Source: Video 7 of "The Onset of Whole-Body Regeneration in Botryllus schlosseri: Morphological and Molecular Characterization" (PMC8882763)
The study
Botryllus schlosseri is a colonial tunicate. Its small individuals (zooids) sit in a shared soft matrix, the tunic, and are joined by blood vessels whose blind tips are called ampullae. The authors cut out all zooids and their buds with fine tools, leave the tunic and vessels on the glass, and study how a new body begins to form.

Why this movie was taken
To follow a small region of a living colony after surgery, before it was fixed and examined under the microscope. Photographs were taken with a camera and macro lens every 5 min at 18°C, without fluorescent markers; this is a digitally magnified area. The single view covers about 0 to 22 h post-injury. No clock or scale bar is visible in the first and last frames. The white arrowhead (first frame) and white circle (last frame) are the authors' marks on the spot of interest.

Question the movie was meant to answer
What happens over time at the marked spot, in the tunic and in the vessels around it?

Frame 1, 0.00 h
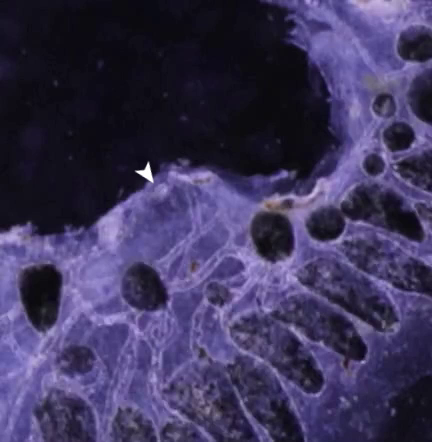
The colony fragment has lost its zooids and buds, and with them the hearts that normally drive blood through the shared vessels. What remains is the tunic, a cellulose-rich matrix containing scattered cells, and an epithelium-lined vascular network ending in ampullae. In other work on this species, pumping by the ampullae keeps blood flowing after zooid removal (PMC8675491). Whole-body regeneration from vessels has been traced to blood-borne cells in the related Botrylloides diegensis (PMC7477574), but in B. schlosseri one group found new zooids only where bud tissue had been left outside the vessels and then reattached to them (PMC8675491). The movie therefore asks whether the marked spot heals, remodels its vessels or begins a new body, and from which tissue.

At this first time point the wound is open: a ragged tunic margin borders the dark space probably left by the excised zooids. Elongated ampullae, packed with dark, mottled contents that are probably pigmented blood cells, line the outer side. The rounded dark bodies nearer the cut are probably ampullae contracted or seen end-on. Between them, narrow vessels show paired pale walls and little dark content, suggesting that they are partly drained or constricted. The arrowhead marks a small pale patch at the cut edge, perhaps a severed vessel end or leftover zooid or bud tissue; no bud is recognisable. A single frame cannot show whether blood is flowing.

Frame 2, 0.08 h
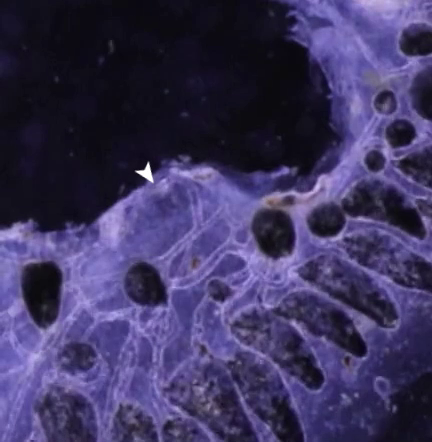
The fragment is still in its immediate post-injury state: after five minutes the wound remains open, and neither a bud nor clear vessel remodelling is visible at the marked spot. The pale patch there is essentially unchanged.

The ampullae keep nearly the same outlines and stay packed with dark contents, so there is no sign of large-scale emptying or collapse of the vascular bed. Severed vessels have probably been plugged already, since vessels of this species clot rapidly after such surgery (PMC8675491), although sealing cannot be seen directly here.

The cut edge, the inner ampullae and a pigmented speck in the outer tunic all shift together by the same small amount, so this is movement of the specimen or camera and not tunic contraction. Some outer ampullae shift slightly more than the rest, toward the wound, which may be the first trace of vascular contraction. Ampullar pumping is not ruled out, because one image every five minutes would miss beats faster than that.

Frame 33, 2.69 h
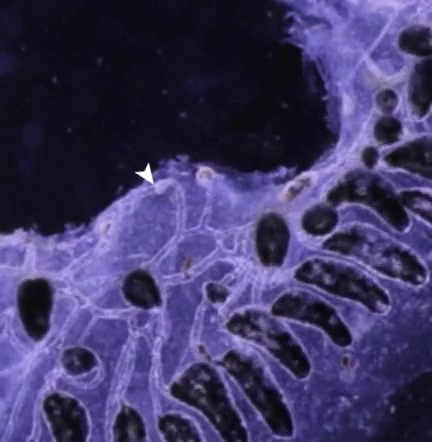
The vascular bed is contracting and the severed vessels are probably being closed off. The elongated ampullae have narrowed and their outer tips have drawn back toward the wound, opening wider strips of tunic between them. Some narrowing is already clear by half an hour and then continues gradually, so this is sustained shrinkage rather than a single pumping beat. Contraction of the vascular epithelium, with blood redistributed or lost, would explain it. Their contents have become dark masses with coarse pale patches, perhaps haemocytes crowding together as flow slows.

At the cut edge, a vessel present from the start bends toward the arrowhead and meets the pale patch, which becomes a brighter, more compact body. The patch shows no lumen of its own, so it could be the vessel's plugged end or a piece of leftover tissue lying against it. A neighbouring vessel ends in a rounded knob that formed from a flatter pale patch by about 1.6 h, probably a retracted, plugged stump. Pigmented tissue farther along the wound has shortened from a strand into a compact body, possibly a contracting vessel or zooid remnant. The tunic gap remains open, and no bud is recognisable.

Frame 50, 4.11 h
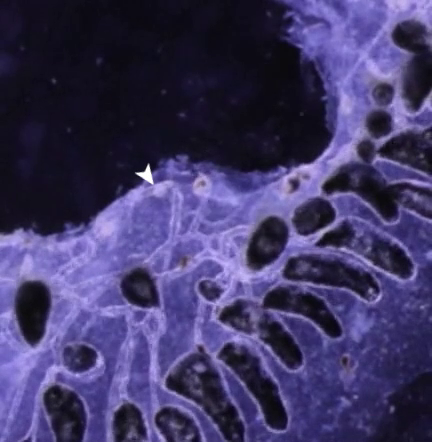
The vascular bed keeps contracting, but now mostly as a connected network hauled toward the wound rather than as individual ampullae narrowing. The outer ampullae retreat gradually from the periphery with their breadth largely kept, while a pigmented speck in the outer tunic and much of the cut margin stay put. This makes drift of the whole specimen an unlikely cause. The vascular epithelium is probably shortening and pulling the ampullae through a deformable tunic. Vessels between ampullae and wound become more crowded, and the large oval ampulla near the cut tilts as the network shifts around it.

The knobbed vessel end begins withdrawing from the margin from about 3.3 h and gains a darker centre, consistent with a retracting stump holding trapped haemocytes. The pigmented remnant farther along condenses into a dark core with a small separate-looking piece, and the tunic edge beside it is smoother. At the arrowhead the pale body stays at the margin, but the vessel that met it starts to draw back and straighten, tapering toward it through a faint neck. No bud is recognisable.

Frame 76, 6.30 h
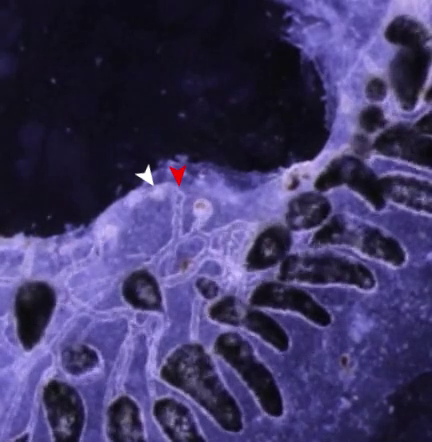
The two severed vessels now behave differently. The vessel that met the arrowhead patch stops withdrawing by about 4.6 h; its slanting end then closes over into a small blind tip, marked by the new arrowhead, and begins to edge back toward the margin. The patch stays in place, with only a faint pale bridge between them, so it is more likely a separate piece of tissue or clot left at the cut than the vessel's lasting end. The neighbouring knobbed stump withdraws much farther, fastest until about 5.2 h and then more slowly, becoming a rounder pale bulb with a small dark core. Shortening of the vascular epithelium probably pulls it back, with trapped haemocytes plugging its tip.

The ampullae also keep moving toward the wound past the stationary outer speck, and vessels bunch more tightly beside the large oval ampulla near the pigmented remnant. One small ampulla near the cut fades and a neighbouring rounded one becomes mottled, suggesting that blood cells are leaving or clumping. The wound margin barely changes, and no bud is recognisable.

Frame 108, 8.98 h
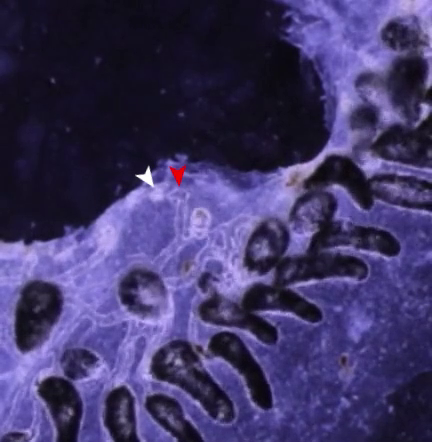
The vascular network is still contracting toward the wound, but its parts now behave differently. The outer ampullae keep withdrawing past the stationary tunic speck, several of them becoming slimmer, while some inner ampullae round up and lose their uniformly dark contents. The rounded ampulla behind the marked vessel swells and pales on one side from about 7.6 h, and those near the pigmented remnant become mottled. Contraction at the periphery is probably pushing plasma inward and redistributing haemocytes, though tilting could also alter their apparent size.

The marked vessel has stopped retreating: its tip re-extends slightly toward the margin until about 8 h and broadens into a small T-shape, now clearly separate from the pale patch. Renewed pressure in the blind vessel or epithelial spreading could reopen it. The neighbouring stump loses its dark core and withdraws slightly; late in the interval it becomes an elongated, two-lobed bulb. Trapped cells may have dispersed or been cleared while the stump folded. Its lobes alone do not identify a bud. The curved ampulla also presses into the pigmented remnant, while the wound margin barely changes.

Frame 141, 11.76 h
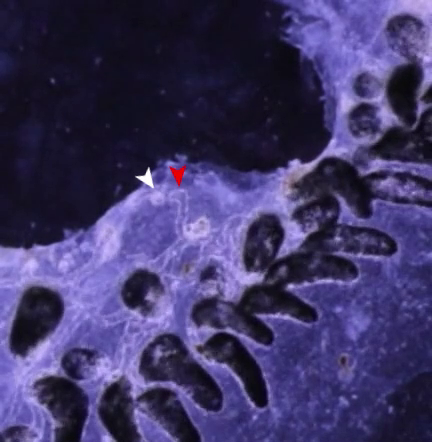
The outer ampullae are still being drawn toward the wound past the stationary tunic speck, but they now become stouter, especially at their inner ends, so shortening has overtaken the earlier slimming. Behind them, connecting vessels lose their clear paired walls and crowd into a pale meshwork, probably as they collapse and fold. The rounded ampulla behind the marked vessel reverses its earlier swelling: its pale side shrinks and its dark contents compact, consistent with plasma leaving while haemocytes stay behind, although rotation could contribute. Rounded ampullae farther along the wound also become grainy, suggesting clumped blood cells.

The marked vessel holds its position, but its T-shaped tip becomes a hook bending toward the patch at the white arrowhead. That patch rounds into a small discrete body and moves slightly inward, which suggests living tissue more than inert clot; no link to the vessel is visible. The neighbouring two-lobed stump collapses into a broader, irregular clump against the marked vessel, supporting folding rather than budding.

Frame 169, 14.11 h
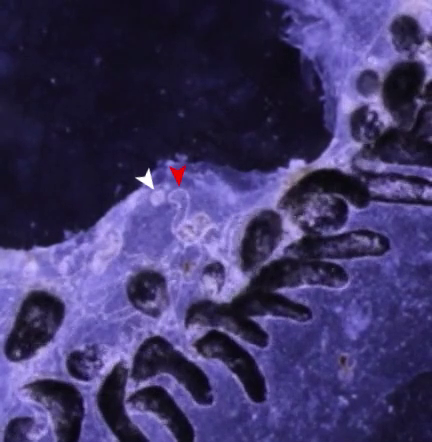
The tissue beside the cut is rounding into closed forms while the contracting network keeps rearranging behind it. The body at the white arrowhead becomes a smoother, slightly larger pale sphere and barely moves. That suggests a closed piece of tissue, such as a leftover bud or zooid fragment or a pinched-off vessel end, more than debris. In this species, tissue fragments left outside the vessels after surgery have been seen to reattach to them and continue developing (PMC8675491), but no double wall or internal structure identifies a bud here. The marked vessel's hook opens gradually into a rounded blind bulb, and its stalk buckles into an S, probably because its base is pushed toward a tip held in the tunic. The neighbouring clump spreads into several pale, thin-walled lobes, so its collapse was not final.

The outer ampullae still creep toward the wound, but several slim and bend again, reversing their earlier stoutening. Their inner ends crowd into nearly continuous dark rows, through overlap or blood packing the connections. The small faded ampulla regains a distinct pear-shaped wall, partly filled with dark cells. The curved ampulla wraps around its mottled neighbour, although fusion is not evident.

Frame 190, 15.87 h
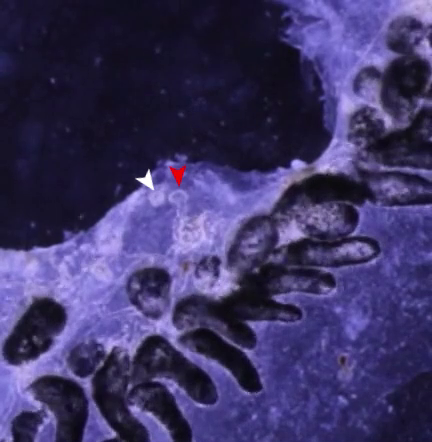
Most ampullae are still hauled toward the wound past the stationary tunic speck, but contraction is no longer uniform. The broad-based ampulla at one end of the row has reversed since about 14.1 h and its tip edges outward and sideways, and at the other end the mottled ampulla beside the curved one lengthens with its tip pushing outward. Several chambers also loosen their packed blood: the large oval ampulla near the curved one broadens and pales progressively from about 15 h, with a mottled centre. Plasma is probably being pushed into these chambers, diluting their haemocytes, although flattening would look similar. The pear-shaped ampulla loses its clear compartment as dark cells spread through it, while the row's inner ends merge into a denser dark mass, through overlap or confluence.

The marked vessel keeps its blind bulb in place while its S-shaped stalk straightens, so the buckling was temporary. The stalk looks narrow and beaded in some images, but its paired walls remain traceable, so there is no evidence that it is separating. The neighbouring lobes crumple into a compact meshwork against it. The body at the white arrowhead stays put and roughly the same size, with a somewhat less even interior, but shows no bud architecture.

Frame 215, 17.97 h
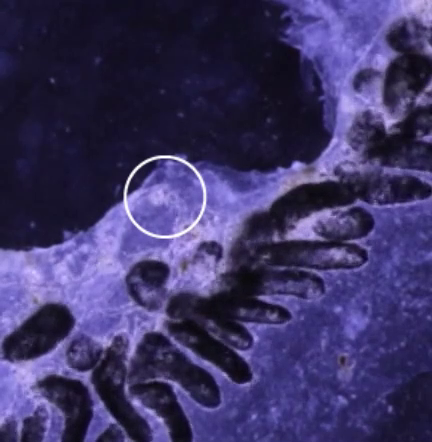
The body near the cut and the marked vessel's blind tip come together. Between about 16.3 and 17.5 h the tip swings toward the body, which hardly moves, until their pale walls touch inside the authors' circle; the tip's wall then begins to slide along the inner side of the body. The vessel is therefore the active partner, probably through epithelial spreading or renewed filling. Their epithelia may be adhering or fusing, but a shared lumen is not resolved, nor is a double-walled bud. The stalk grows faint but its paired walls can still be followed inward, so the tip probably remains connected to the network. The neighbouring meshwork breaks down into faint material from about 17 h, probably through collapse or resorption.

Behind them, the large oval ampulla darkens and loses its outline within a nearly continuous dark band linking the curved ampulla to the row. Its earlier paling was therefore temporary: blood probably refills it, and overlap or confluence may join the chambers. The mottled ampulla's inner end withdraws, opening a pale gap, while its tip keeps advancing. Dark cells in the pear-shaped ampulla gather into a cap. Most outer tips of the row still retreat past the stationary tunic speck.

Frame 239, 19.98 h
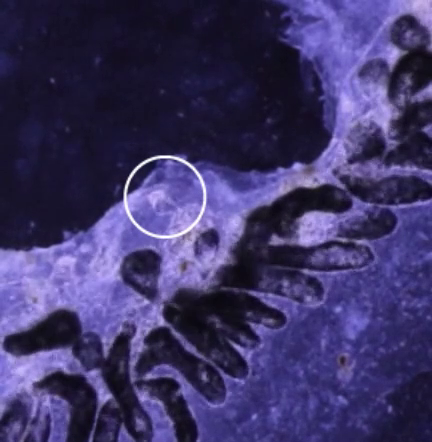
The contraction toward the wound is giving way to local rearrangement, with some ampullae moving outward. The mottled ampulla's advance into the outer tunic is now about half as fast again as in the previous two hours, while the stationary speck holds; the ampulla next to it reverses at about 18.6 h and extends slightly. Other tips shift only a little or still retract. Pressure from redistributed blood, or active crawling of the ampullar epithelium, could drive this. The curved ampulla now ends bluntly, clear of its outer neighbour, so their apparent continuity was overlap rather than fusion. Farther along, several inner ends converge into a fan.

In the teardrop-shaped ampulla behind the marked spot, dark cells spread beyond their cap and fill most of the chamber as it tapers to a narrow neck, probably because plasma is squeezed out or haemocytes enter.

Inside the circle, the vessel tip does not simply collapse. Its wall keeps sliding beneath the body until it spans most of the body's inner face, and the tip opens into a dim space bounded by two faint walls, with the bright body seated over its end like a cap. This looks like the body attaching to an open vessel end, although fusion and a shared lumen are not resolved. No bud is recognisable, and the wound margin stays unchanged.

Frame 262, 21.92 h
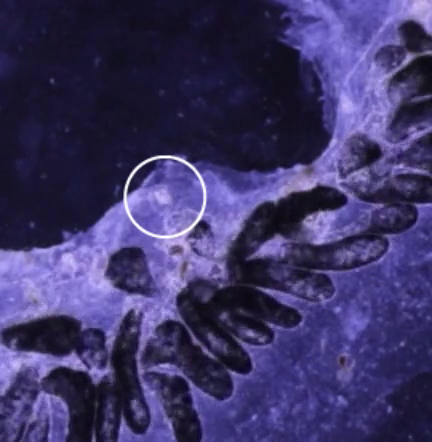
The vascular bed has largely switched from contraction to re-expansion. Most ampullae in the row behind the marked spot now advance outward or sideways past the stationary tunic speck, so the shift that began at the ends of the row has spread through it. This matches the regression and re-extension over about 24 h reported for this species after zooid removal (PMC8675491). Refilling with blood, active epithelial crawling, or both could drive it. Their inner ends separate into individually walled chambers from about 21 h, so much of the earlier dark mass was overlap rather than confluence. The teardrop-shaped ampulla shifts away from the row and broadens as its narrow neck disappears, while its smaller neighbour again shows a dark cap over a paler compartment. A brown pigmented clump becomes distinct between them by about 21.6 h, perhaps gathered pigment cells or remnant material.

Inside the circle, the dim compartment under the pale body rounds up inside a faint wall until about 21 h, then narrows and disappears by about 21.4 h. The vessel lumen there has probably emptied or been drawn closed. The body becomes compact and rounded again and shifts slightly along the margin; only faint pale material still leads inward from it. It could be leftover tissue attached to the vessel, a very early vesicle or a resorbing remnant; only sections could decide. The wound edge stays put, so vessel remodelling far exceeds visible tunic closure.

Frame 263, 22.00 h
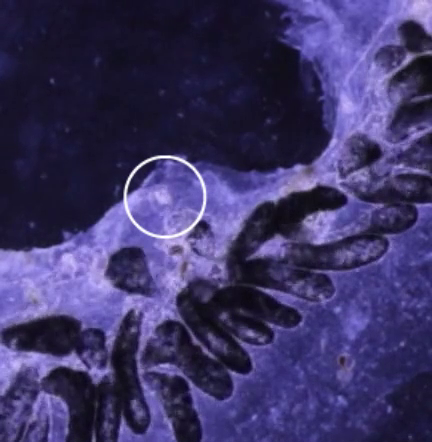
The system shows no visible change in this last step, and none can be inferred from it. The ampullae keep their outlines, tip positions and even the mottling of their haemocytes, and the small pale body inside the circle stays compact, with no double wall resolved. Every earlier five-minute step shows far more change than this, even in haemocyte texture, so this is almost certainly a repeat of the previous image and not evidence that ampullar movement or blood flow has stopped.

The movie therefore ends with one small pale body where the marked vessel tip met it, beside a wound margin that has not visibly closed. Whether it is leftover tissue taking hold on the vessel, an early vesicle or a remnant being resorbed remains a question for the fixed tissue.

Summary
After the zooids and their hearts are removed, the tunic keeps a network of contractile, epithelium-lined vessels and blood-filled ampullae. The ampullae narrow within the first hours, and most then retreat toward the wound past a stationary tunic speck until about 17–20 h, while connecting vessels crowd and collapse, probably because the vascular epithelium shortens. At the cut, a severed vessel draws back from a pale patch between about 3.3 and 4.6 h, then closes into a blind tip that edges back toward the margin until about 8 h. The patch becomes a small sphere by 14 h. A neighbouring stump withdraws much farther, folds and fades from about 17 h. The blind tip bends toward the sphere, touches it at about 17.5 h, slides beneath it and opens a dim walled space there that is gone by about 21.4 h, leaving one compact body. Ampullar contents repeatedly pale, mottle and darken, suggesting shifting plasma and haemocytes. Outward movement begins at the two ends of the row by about 14 h and involves most of it by 21.9 h. The wound margin smooths in places but does not visibly close. Five-minute sampling cannot resolve heartbeat-like pumping or blood flow, and the last frame repeats the one before it.

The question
The movie answers this partly. It clearly shows vessel retraction and remodelling: the vessel meets the patch at 2.69 h, has a separate hooked tip at 11.76 h, touches the rounded body by 17.97 h and lies under it as a walled space at 19.98 h; one compact body remains at 21.92 h. The vessel tip does most of the approaching. The surrounding ampullae contract inward and later re-expand, while the tunic edge stays nearly fixed. In other work on this species, vessels regress and re-extend over about 24 h after zooid removal, and bud tissue left outside the vessels can reattach to them and grow (PMC8675491); the marked body could be such a fragment, but its origin is not visible. No shared lumen, double-walled vesicle or bud is resolved, so attachment, early regeneration and resorption all remain possible until sections are examined.

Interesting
First, ampullae switch from retreat to outward extension, starting at the ends of the row by about 14 h and reaching the middle at about 17–20 h. This could mark restored blood pressure or renewed epithelial crawling. I am confident of the movement, not its cause. Faster imaging of blood flow, with actomyosin inhibition or controlled changes in vascular pressure, could separate these.

Second, the vessel tip moves to a nearly stationary body and spreads beneath it before the space between them disappears. The vessel may be actively capturing leftover tissue, or the contact may be passive, with the tip carried by shifting tunic. I am confident of contact and unsure of fusion. Epithelial labelling, dye injected into the vessel, and serial sections at 17–21 h would test for a shared lumen.

Third, two neighbouring ampullae behind the spot handle their dark cells differently: in the small pear-shaped one the cells disperse and gather again into a cap, while in the larger teardrop-shaped one a cap spreads to fill the chamber. Settling, adhesion or plasma exchange could segregate haemocytes; I am moderately confident, because tilting could mimic this. Labelled haemocytes imaged in three dimensions, with the specimen reoriented to test gravity, would help.

